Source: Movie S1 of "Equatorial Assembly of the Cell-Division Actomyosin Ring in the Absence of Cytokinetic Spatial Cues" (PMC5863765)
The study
The authors enzymatically remove the cell wall of fission yeast (Schizosaccharomyces pombe) to make rounded spheroplasts, cultured with 2-deoxyglucose to inhibit wall regrowth in sorbitol-stabilised medium. They ask what determines where the actomyosin ring used for cell division is placed once cell shape, cell wall and known positioning proteins are removed or disturbed.

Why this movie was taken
It is part of the basic description of wild-type spheroplasts, with no mutation in the positioning proteins and no drug that targets actin. The cell expresses LifeAct-EGFP (green, a proxy for actin filaments) and mCherry-Atb2 (red, alpha-tubulin, used to follow the mitotic spindle and so the cell-cycle stage). Single panel, merged colours. Spinning-disk confocal at 36°C; each frame is a maximum-intensity projection of slices 0.5 µm apart. The printed clock runs from 0 to 21 min over 22 frames, so about 1 min apart. Scale bar labelled 5 µm.

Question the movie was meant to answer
How is actin arranged in a wild-type spheroplast during mitosis, does a ring form, and if so when, where and how large relative to the cell?

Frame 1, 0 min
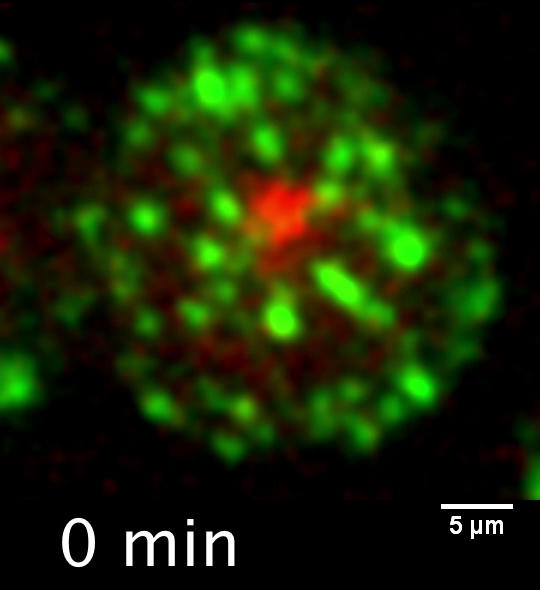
This is a fission yeast cell stripped of its wall, with 2-deoxyglucose hindering regrowth and sorbitol preventing it from bursting. Walled, rod-shaped cells keep actin patches, the sites of endocytosis, mostly at growing tips in interphase. As they enter mitosis, Mid1 leaving the nucleus marks the middle cortex with nodes, while Pom1 and other tip factors keep the ends clear. Myosin II and formin-made filaments then gather the nodes into a ring, which constricts after anaphase as septum wall is laid down. A sphere has no tips or long axis, so the movie tests whether and where this cell can still build a ring.

At present the cell has no ring. LifeAct marks many separate patches spread over the whole rounded surface, so actin has no evident polarity. One short bar near the tubulin could be a filament bundle or merging patches, since the projection flattens both cortical faces together. Tubulin is concentrated in one compact mass near the cell's middle, without long interphase-like arrays, which fits a short early-mitotic spindle or one seen end-on; elongation would confirm the stage. The scale bar implies a cell about 26 µm wide and patches about 2 µm across, implausibly large for this yeast, so I would trust ring-to-cell ratios over absolute sizes.

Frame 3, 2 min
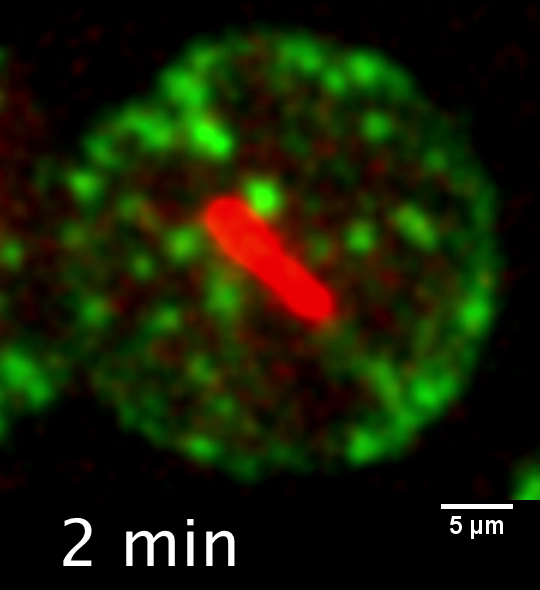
The cell is building its mitotic spindle, which supports the early-mitotic reading of the compact tubulin mass. Tubulin forms a short bar by 1 min and, by 2 min, a brighter, straight rod spanning a bit over a third of the cell's width. Microtubules from the two spindle poles are probably overlapping and being slid apart by kinesin-5, as in walled cells. Some of the apparent lengthening could be a tilted spindle swinging into the plane of view. The rod does not yet show whether chromosomes have separated.

The cell still has no ring. LifeAct patches turn over and shift within a minute, as endocytic patches do, and the earlier bar did not persist, so it was probably merged patches or a transient bundle. By 2 min actin makes a more continuous rim, with fewer bright patches over the face. That could be filaments starting to spread along the cortex, but a change in the depth sampled would look similar. No band crosses the spindle's middle.

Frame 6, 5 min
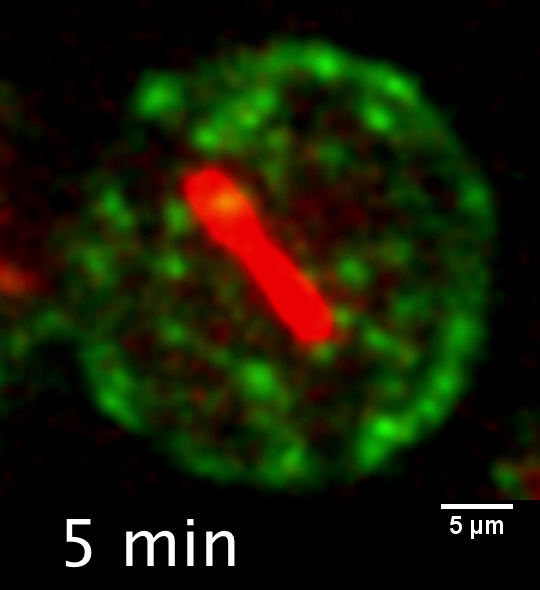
The spindle has lengthened and now appears to pause. Its tubulin rod grows from about 38% of the cell's width at 2 min to just under half at 4 min, then hardly changes by 5 min, while its axis wavers slightly. Walled cells show slow early growth, then a phase of little or no elongation through metaphase and anaphase A, then fast anaphase B (PMC6391065). The pause may be that middle phase, but it rests on one interval, and without a chromosome or pole marker I can't confirm the stage. Kinesin-5 and its partners probably drove the earlier growth by sliding overlapping microtubules; a tilted spindle swinging into view could add to it. The rod does not yet reach the cortex, so neither pole appears to be pressing on it.

Actin has still not committed to a ring. Patches over the cell face change within a minute, and the spots touching the spindle come and go, so they are probably cortical patches projected onto it. LifeAct follows much of the periphery in arcs, strongest along one side, perhaps filaments gathering between patches. The arcs trace the cell outline, where cortex seen edge-on looks brighter, and none crosses the spindle midzone, so they are not yet evidence of a ring.

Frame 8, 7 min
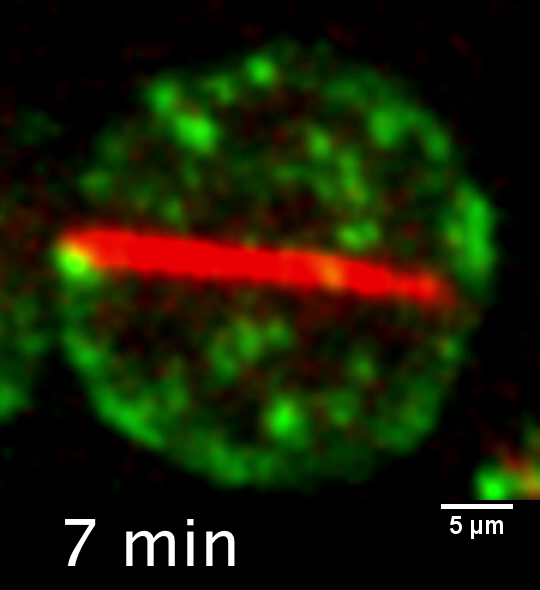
The spindle has almost certainly entered anaphase B, when its poles are driven apart to separate the chromosome sets. After barely changing from 4 to 5 min, it grows by about a quarter to span some 60% of the cell's width at 6 min, then by nearly half again to about 90% at 7 min, becoming thinner as it lengthens. In walled cells, kinesin-6 Klp9 slides the midzone microtubules at this stage, and elongation levels off near 1.2 µm/min even with extra Klp9 (PMC6391065). The last step exceeds that even if the cell is only a third of its labelled size, so a tilted spindle levelling into view probably contributed. It also swung by about 45° over the interval, showing that its axis is not fixed in this rounded cell. One end now meets the cell edge and the other lies close to it, yet the rod stays straight, with no sign of buckling.

Actin still forms no ring, although walled cells normally have one by this stage. LifeAct remains in patches and peripheral arcs, and no band crosses the midzone. The bright spot at one spindle end is probably a cortical patch overlapping it.

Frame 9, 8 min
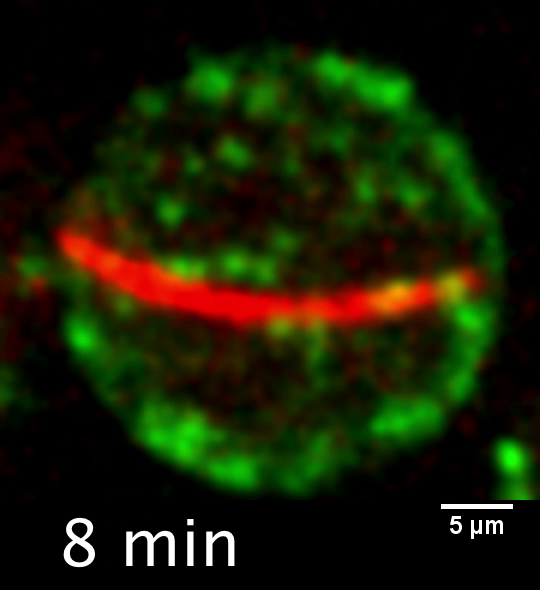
The spindle is now too long to stay straight inside this round cell. At 7 min it was a straight rod. By 8 min it bows in a smooth curve, with both ends at or very near the cell edge and its contour about a tenth longer, roughly matching the cell's diameter. Anaphase B sliding probably continues while the cortex, and the nuclear envelope that persists through yeast mitosis, resist the poles, so the microtubule bundle buckles under compression. The cell outline hardly changes, suggesting that the bundle yields before the cortex does. A spindle sliding along the curved inner surface could look similar in projection. Thinning along one half fits fewer microtubules per cross-section as overlap is used up.

Actin still forms no ring. LifeAct patches have rearranged again and are brighter in peripheral clusters. A few line up beside the spindle's concave side, but they run along it rather than across the midzone, so this is probably chance overlap of cortical patches.

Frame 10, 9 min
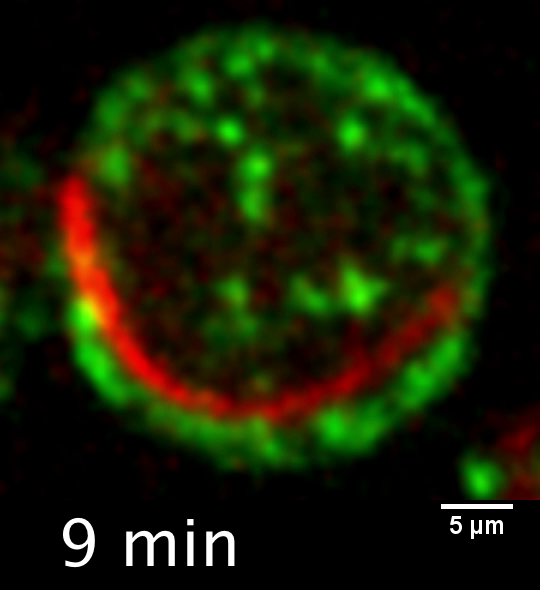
The spindle is still elongating, and with no room left across the cell it now follows the inside of the cortex. Its contour has grown by about 30% in one minute, to some 1.3 cell diameters, while its ends have come slightly closer together in projection. The shallow bow has become a deep arc that sweeps round about half of the cell. That combination favours buckling under compression, with midzone sliding continuing until the cortex supports the bent bundle. Part of the gain could still be tilt levelling out. The cell outline stays round, so the spindle gives way rather than the cortex. The tubulin bundle is also thinner, and fainter toward one end, consistent with shrinking overlap or that half lying deeper.

Actin still forms no ring. LifeAct makes a patchy band beside the arc, but it runs parallel to the spindle and clusters were already there at 8 min. A short column of patches over the cell face may be a chance alignment.

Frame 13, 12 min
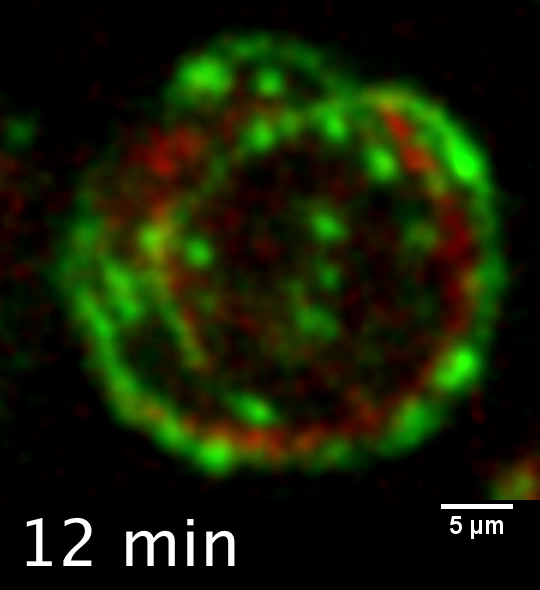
The spindle finishes elongating and comes apart, and actin draws its first line across the cell. The spindle first kept extending, following roughly two-thirds of the circumference at 10 min, about 1.7 cell diameters of contour. At 11 min it is dimmer and beaded but still traceable end to end, reaching nearly two diameters. By 12 min it has broken up: one arm has left the cell edge and lies inside it, and the rest is faint. That fits spindle disassembly ending anaphase, although bleaching or depth could contribute to the dimming.

From 10 min the LifeAct margin near one spindle end moves inward, further at each minute, leaving tubulin in a lobe with little cortical actin. By 12 min a fairly continuous LifeAct line curves inward across the cell, and the detached tubulin arm lies along part of it. This is the first ring candidate: linear rather than patchy. Faint cytoplasmic signal still fills a nearly round outline beyond it, so it is probably not a deep furrow; actin may be gathering into the line and leaving the lobe. The line would be off-centre if seen edge-on, but could be one side of a tilted loop. A closed loop is not visible, and a cortical fold, perhaps started by spindle pushing, remains possible.

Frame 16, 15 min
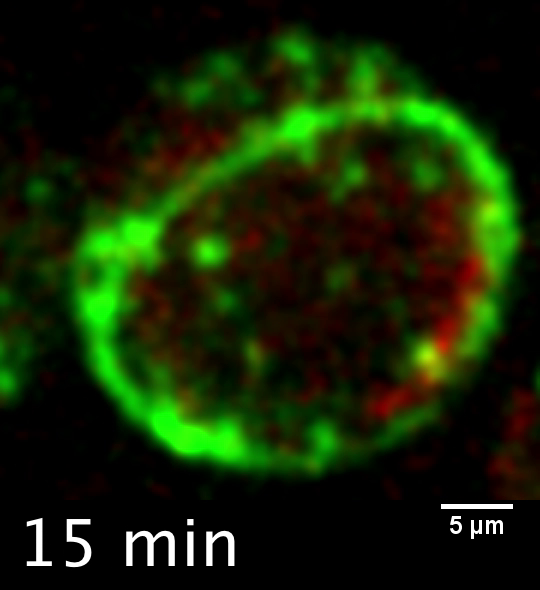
The cell has now most likely assembled a division ring, after the spindle finished elongating. At 13 min LifeAct was open on the notched side; by 14 min patch clusters strung out there nearly bridged it. By 15 min a brighter, almost continuous band closes into an oval, weakest beside the remaining tubulin, and fewer patches lie over the cell face. Actin has probably shifted toward formin-made bundles gathered by myosin II, though neither is labelled here. Edge-on cortex cannot explain the whole oval, because one side crosses inside the dimmer lobe.

The oval's long axis nearly matches the cell's width and its short axis is about seven-tenths of that, as expected of a near-equatorial ring tilted by roughly 45°; its centre lies only about 6% of a cell diameter from the cell's centre. That weakens the off-centre reading at 12 min. A separate thin inner line persists to 14 min and then disappears, perhaps absorbed into the band or disassembled. Tubulin remains mainly as a short arc along one side, consistent with mitotic exit. Constriction is not yet established.

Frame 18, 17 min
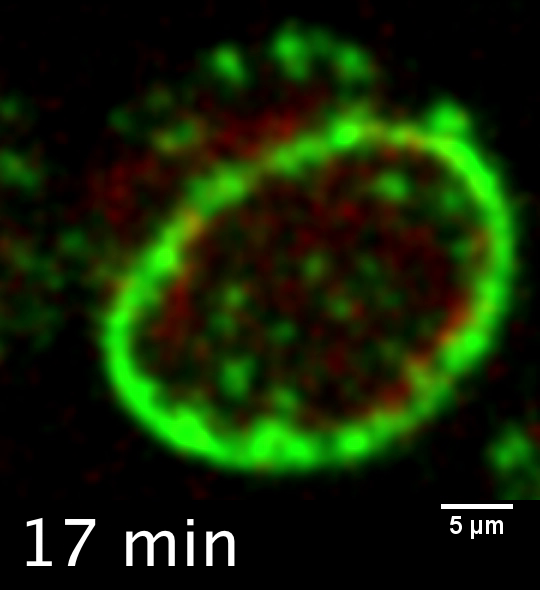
The division ring is consolidating and has probably begun to constrict. At 15 min LifeAct was split into clusters on the notched side and thin beside the tubulin. By 16 min the split side had merged into a single band, and by 17 min the thin stretch had filled in, so the loop is now closed and more even. Myosin II is probably pulling bundles together while formins add filaments.

The oval shrinks by about 6% in both dimensions, but not together: its long axis shortens by 16 min and its short axis only by 17 min. A change in tilt alone should not shorten the long axis, but some of that early loss is the outlying cluster being drawn in, and the later loss could be tilt. More of the dim lobe now lies outside the ring, so the ring may also be sliding over the cortex, as reported in other wall-deficient fission yeast (PMC3892166). Patches and diffuse tubulin persist in the lobe, suggesting it is still living cytoplasm. The bright tubulin arc has faded by 16 min to faint streaks, mostly along the ring, which persist at 17 min and could be new interphase microtubules or remnants.

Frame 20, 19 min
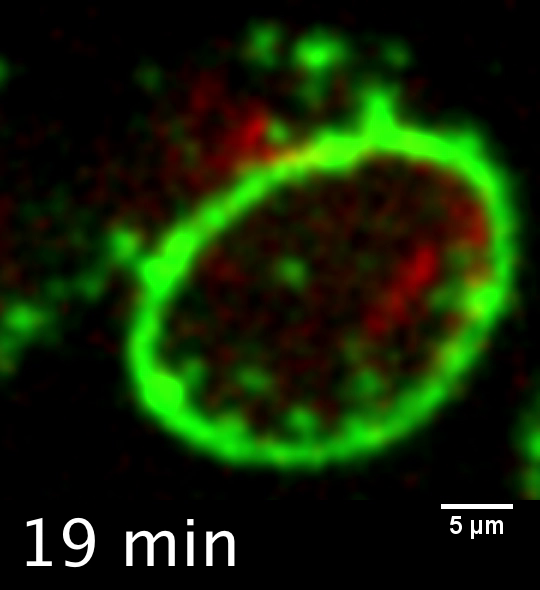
The division ring is compacting and still constricting slowly. Its outline shrinks at both steps, by about 5% overall, which supports the earlier hint of constriction, though drift in tilt could add to so small a change. At 18 min LifeAct was beaded along one arc and splayed into a wide, faint mesh on the side away from the lobe; by 19 min that mesh has tightened and the loop is smooth and brighter, with a few thick knots. Myosin II is probably pulling loose bundles together. A short spike joins the ring on the lobe side, perhaps a side bundle or patch being drawn in. The lobe keeps its patches, so it remains live cytoplasm.

Tubulin now favours new microtubules over spindle remnants. Short bundles lie against opposite sides of the ring at 18 min, then one inside its outline and another in the lobe at 19 min. In walled cells, microtubules regrow from the ring after anaphase; that may be happening here.

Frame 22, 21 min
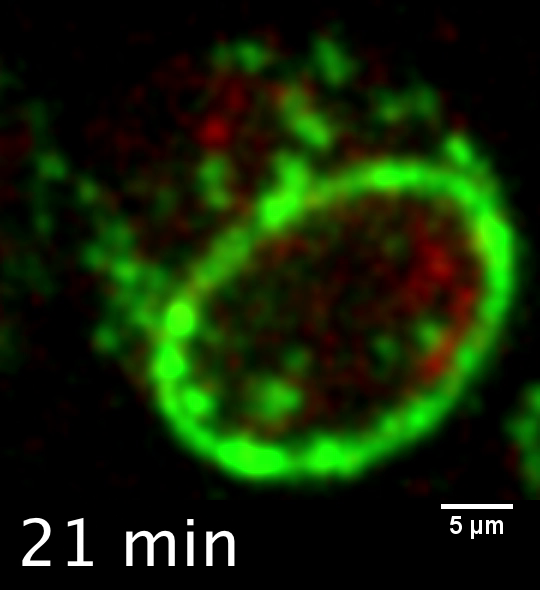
The division ring keeps shrinking while it slides over the cortex, with no sign that it is cutting the cell in two. Its outline loses about 7% over two minutes, or roughly a sixth since 15 min, too sustained a loss of the long axis for tilt alone; the oval's proportions have barely changed meanwhile. The lobe-side arc retreats toward the main body while the opposite arc stays at the cell margin, so the ring's centre has moved about twice as far from the cell's centre as at 15 min, exposing more patch-studded lobe. With wall growth inhibited, probably little septum anchors the ring, so myosin II tension can pull it toward a smaller circumference; real furrow ingrowth may also contribute.

The smooth loop of 19 min was temporary: LifeAct gathers into knots, thins opposite the lobe at 20 min, then refills there and fades between knots on the lobe side. Local contraction may be outpacing filament supply. Tubulin forms short bundles that lie along the ring's inner edge by 21 min, favouring regrowth.

The movie ends with a large ring, first closed after spindle elongation, but division incomplete.

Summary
A wall-less fission yeast cell completes spindle elongation and then gathers its actin into one large ring. At 0 min LifeAct marks scattered patches, probably endocytic, around a compact tubulin mass. The spindle lengthens to 4 min, pauses to 5 min, then spans most of the cell by 7 min, as expected of anaphase B sliding. It bows at 8 min, then bends along the cortex from 9 min, reaching nearly two cell diameters by 11 min. By 12 min its tubulin has broken up, the LifeAct margin has moved inward on one side and a first LifeAct line crosses the cell. Patches give way to an almost continuous loop by 15 min, closed by 17 min. Formins and myosin II probably build and tighten it, though neither is labelled. The loop then shrinks by about a sixth, from 15 to 21 min, while patch-bearing cytoplasm remains outside it. With little wall to anchor it, the ring is probably sliding as well as constricting: its centre moves away from the cell's centre as it shrinks. Division is incomplete at 21 min.

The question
Partly answered. Actin stays mainly in patches and peripheral arcs through most of spindle elongation (0 to 9 min), and a ring does form: a candidate line at 12 min, a nearly complete loop at 15 min and a closed one at 17 min. It follows spindle elongation, later than in walled cells, though an earlier faint ring could be hidden among patches. At 15 min its long axis nearly equals the cell's width and its centre lies close to the cell's, which favours near-equatorial assembly; by 21 min the long axis is about 85% of that width. The oval's shape fits a ring tilted by about 45°, but the projection hides its true plane, so its position relative to spindle and chromosomes is unresolved. One cell cannot establish how typical this is.

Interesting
1. The spindle reaches about 1.3 cell diameters by 9 min and nearly two by 11 min, curving along the cortex. Anaphase sliding may therefore not stop when poles meet the cell edge. I am fairly confident of the bending, less of the rate, because tilt contributes. Three-dimensional pole tracking, with and without Klp9, would test this.

2. The closed ring's lower arc lies, in projection, close to where the bent spindle ran at 9 min. The spindle, or its pushing on the cortex, might influence ring placement. I am unsure: both hug the cell margin, and cell rotation or overlap at different depths could explain it. Volumetric imaging with a myosin marker, and spindle disruption in checkpoint-deficient cells, would help.

3. The ring shrinks unevenly, gathering LifeAct into knots as tubulin reappears beside it. Contraction may outpace filament supply, and the tubulin may be new microtubules growing from the ring, as in the post-anaphase array of walled cells (PMC10047812). Shrinkage is likely; sliding and regrowth are moderately supported. Membrane and septum markers would separate sliding from ingrowth, and a gamma-tubulin marker would test nucleation.

